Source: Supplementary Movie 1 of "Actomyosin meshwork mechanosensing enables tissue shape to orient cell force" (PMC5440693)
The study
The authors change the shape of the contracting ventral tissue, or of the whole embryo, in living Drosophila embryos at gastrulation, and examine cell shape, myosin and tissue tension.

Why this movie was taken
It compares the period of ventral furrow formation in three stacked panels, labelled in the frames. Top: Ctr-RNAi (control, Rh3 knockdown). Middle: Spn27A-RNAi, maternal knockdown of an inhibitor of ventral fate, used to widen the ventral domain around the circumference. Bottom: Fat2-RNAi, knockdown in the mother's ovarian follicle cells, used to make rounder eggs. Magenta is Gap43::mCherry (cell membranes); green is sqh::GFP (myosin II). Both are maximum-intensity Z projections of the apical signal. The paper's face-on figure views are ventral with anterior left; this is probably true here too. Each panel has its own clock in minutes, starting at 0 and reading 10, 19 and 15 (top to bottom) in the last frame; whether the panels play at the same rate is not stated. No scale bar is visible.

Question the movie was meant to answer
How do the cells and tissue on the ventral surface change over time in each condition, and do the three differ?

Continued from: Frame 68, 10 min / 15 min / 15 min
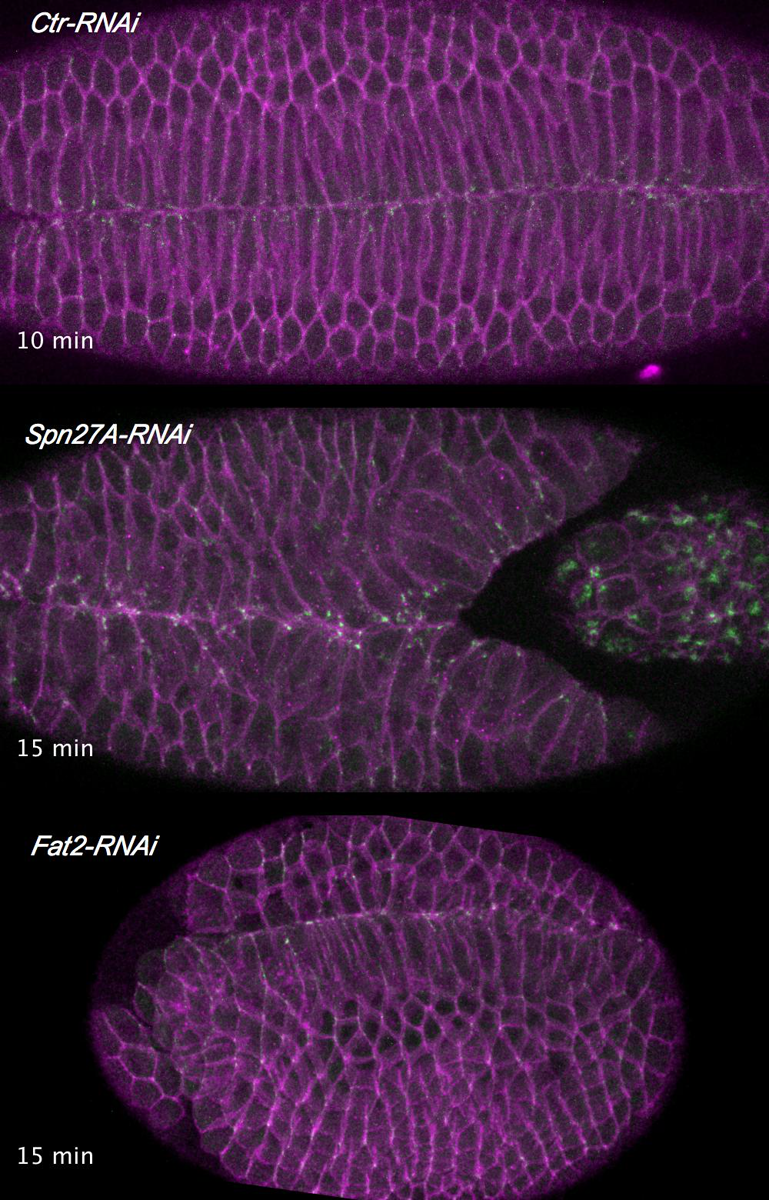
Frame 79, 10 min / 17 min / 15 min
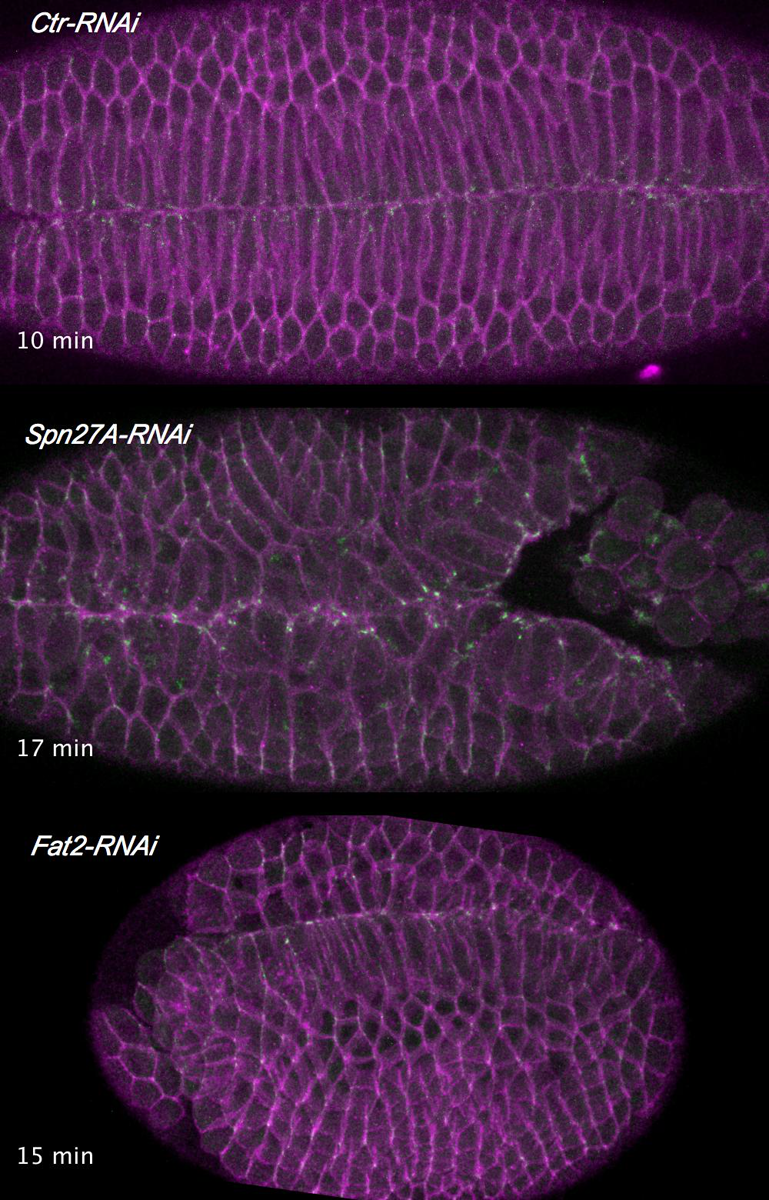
The exposed Spn27A tissue is giving up apical contraction, partly by exchange and partly in place. The island keeps drifting toward the posterior pole and carries its small myosin-rich apices out of view, while cells exposed on the furrow side swell. Over about two minutes these become large, smooth, nearly spherical cells, about twice as wide as a starting apex. Several lose medioapical clumps while in view, leaving faint, diffuse sqh::GFP, so contraction is truly lost in some cells; the remaining clumps lie mainly in the gaps between spheres.

Mitotic rounding is the most likely cause. Mesoderm normally divides after internalisation, and in other work mitotic entry reverses apical constriction and removes medioapical myosin. I see no divisions, however, so relaxation remains possible; pole cells are less likely because some spheres develop from cells with polygonal contacts and medioapical myosin. If mitosis is responsible, the laggards are running out of time to fold.

The seam nevertheless creeps posteriorly between myosin-lined flank lips, while the island's cells drift on ahead of it. Some flanking cells also become broad and round, perhaps from easing stretch or their own mitotic entry. Control and Fat2 remain held.

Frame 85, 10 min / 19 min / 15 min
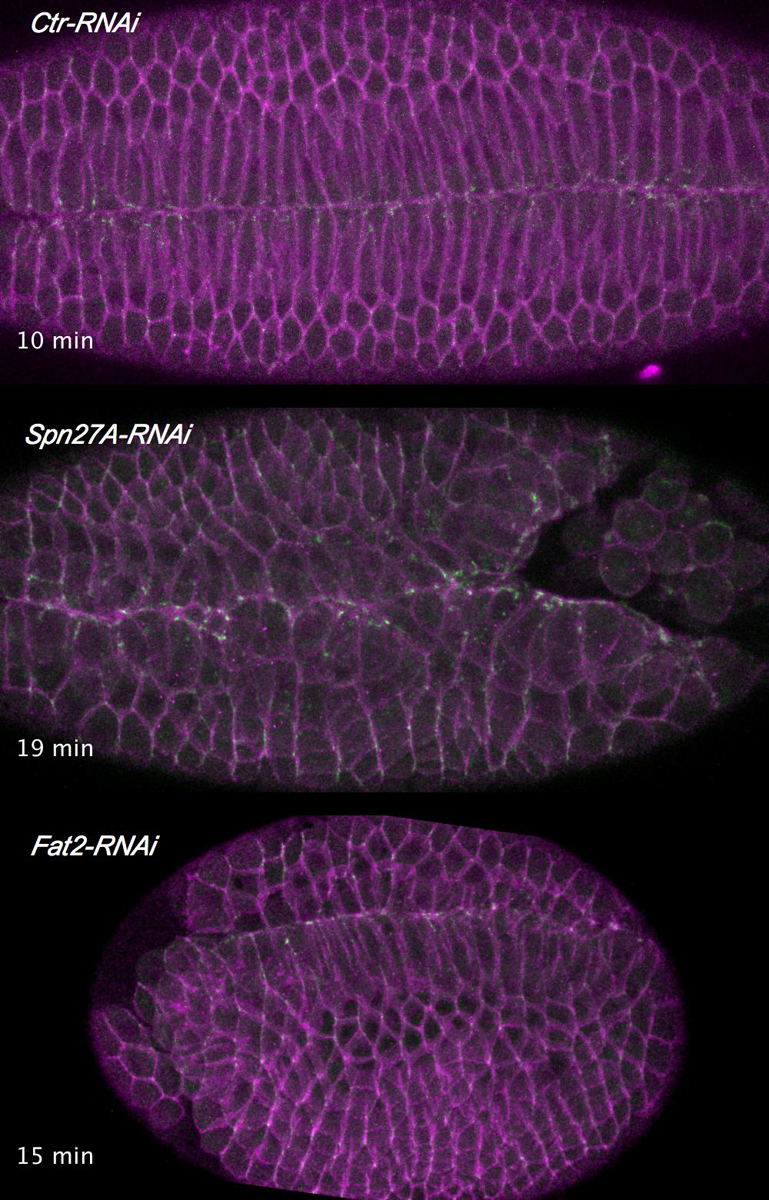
The Spn27A furrow still gains only a little length, while the exposed cells ahead of it complete their change from a contractile sheet to a cluster of loosely attached spheres, still drifting posteriorly. The myosin clumps between these cells thin out, and weak sqh::GFP arcs outline parts of some spheres. This shift from medioapical to cortical myosin fits mitotic rounding, since mitotic entry builds an even actomyosin cortex in a model epithelium (PMC4359025), though I see no cleavage, so it remains unproven. Some sphere profiles become smaller and others nearest the furrow fade, so parts of the cluster are probably sinking below the projected surface; division could also reduce their size.

The seam creeps posteriorly between flank lips, one now edged by a smoother, more continuous myosin line, perhaps under tension. More flanking cells beside the seam broaden and round. On one flank, lateral cells gain sqh::GFP, by about a quarter, on membranes running across the body axis but hardly on those running along it. That resembles the planar-polarised junctional myosin of germband extension in wild type, but the other flank shows no clear rise.

The movie thus ends with a mostly closed Spn27A furrow but an open posterior mouth, whereas control closed along its visible length sooner by its own clock. Control and Fat2 remain held.

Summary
Ventral cells fold inward because medioapical actomyosin shrinks their apices while junctions transmit the pull to neighbours. All three embryos start unfolded, and sqh::GFP marks contractile apices by about 2–3 min.

Control apices collapse across the midline by 5 min: the band falls to about 40% of its width but keeps 93% of its length, and its myosin lines up in head-to-tail strands. The band sinks and stretched flanks meet by 8 min; flank stretch then begins to ease.

Spn27A apices contract over a wide domain along both axes (about 40% narrower, 17% shorter at 4 min), stay fairly round, and hold myosin in rings that later condense to spots. An anterior pit opens by 9 min, becomes a partial furrow around 11 min, and zips posteriorly at 11–12 min. At 13–15 min its far edge reverses: the remaining patch slides toward the posterior pole and cells reappear from the pit side. Exposed cells then lose medioapical myosin and round up, leaving an open posterior mouth at 19 min.

Fat2 apices also contract in a broad patch that shrinks along both axes (about 40% and 23% at 6 min). Its furrow closes first at the presumed posterior end by 10 min, then sweeps anteriorly by 11–13 min, leaving an anterior gap.

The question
The movie answers partly. All three tissues contract, stretch their flanks and internalise cells, but differently. Control makes a narrow, lengthwise-resistant band and a nearly simultaneous midline fold (5–8 min). Spn27A makes rounder apices with myosin rings, a cup-like pit and a late, incomplete furrow (7, 9, 15 and 19 min). Fat2 furrows unevenly along its length (10, 13 min). This fits geometry influencing the direction of constriction, as a review of this system holds (PMC7054018).

With one embryo each, a tilted Fat2 view, panels played at different rates (about 15, 13.5 and 19 s per frame), uncertain clock alignment and no tension measurement, it cannot establish cause. Spn27A loss may also alter fate or contractility levels, and control and Fat2 end early. Another movie of the same study shows a Spn27A and a Fat2 embryo that form no ventral furrow, so the late furrows here are one outcome among several.

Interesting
First, exposed Spn27A cells become spheres with faint myosin (15–19 min). Mitotic entry may be ending their chance to fold. I am moderately confident: cells also enlarge at about 15–17 min in the Spn27A embryo that never furrowed, but no cleavage is visible. Image histone-RFP, and block mitosis by string (Cdc25) knockdown to see whether contraction persists and folding completes.

Second, internalisation travels along the axis: posteriorly in Spn27A (9–13 min) and anteriorly in Fat2 (10–13 min). Sunken tissue may pull in the next rows, or contractility may simply mature at different times. The travel is clear; the relay is a guess. Laser-cut ahead of the pit, or activate or inhibit Rho1 locally with light, and see whether the wave stops or moves.

Third, the Spn27A wave reverses as its patch flows posteriorly (13–15 min). The flow is clear; its cause is not. Posterior midgut invagination or germband extension may pull tissue back out of the pit. Cut between patch and posterior pole, or remove posterior terminal signalling (torso), and see whether the pit finishes folding.

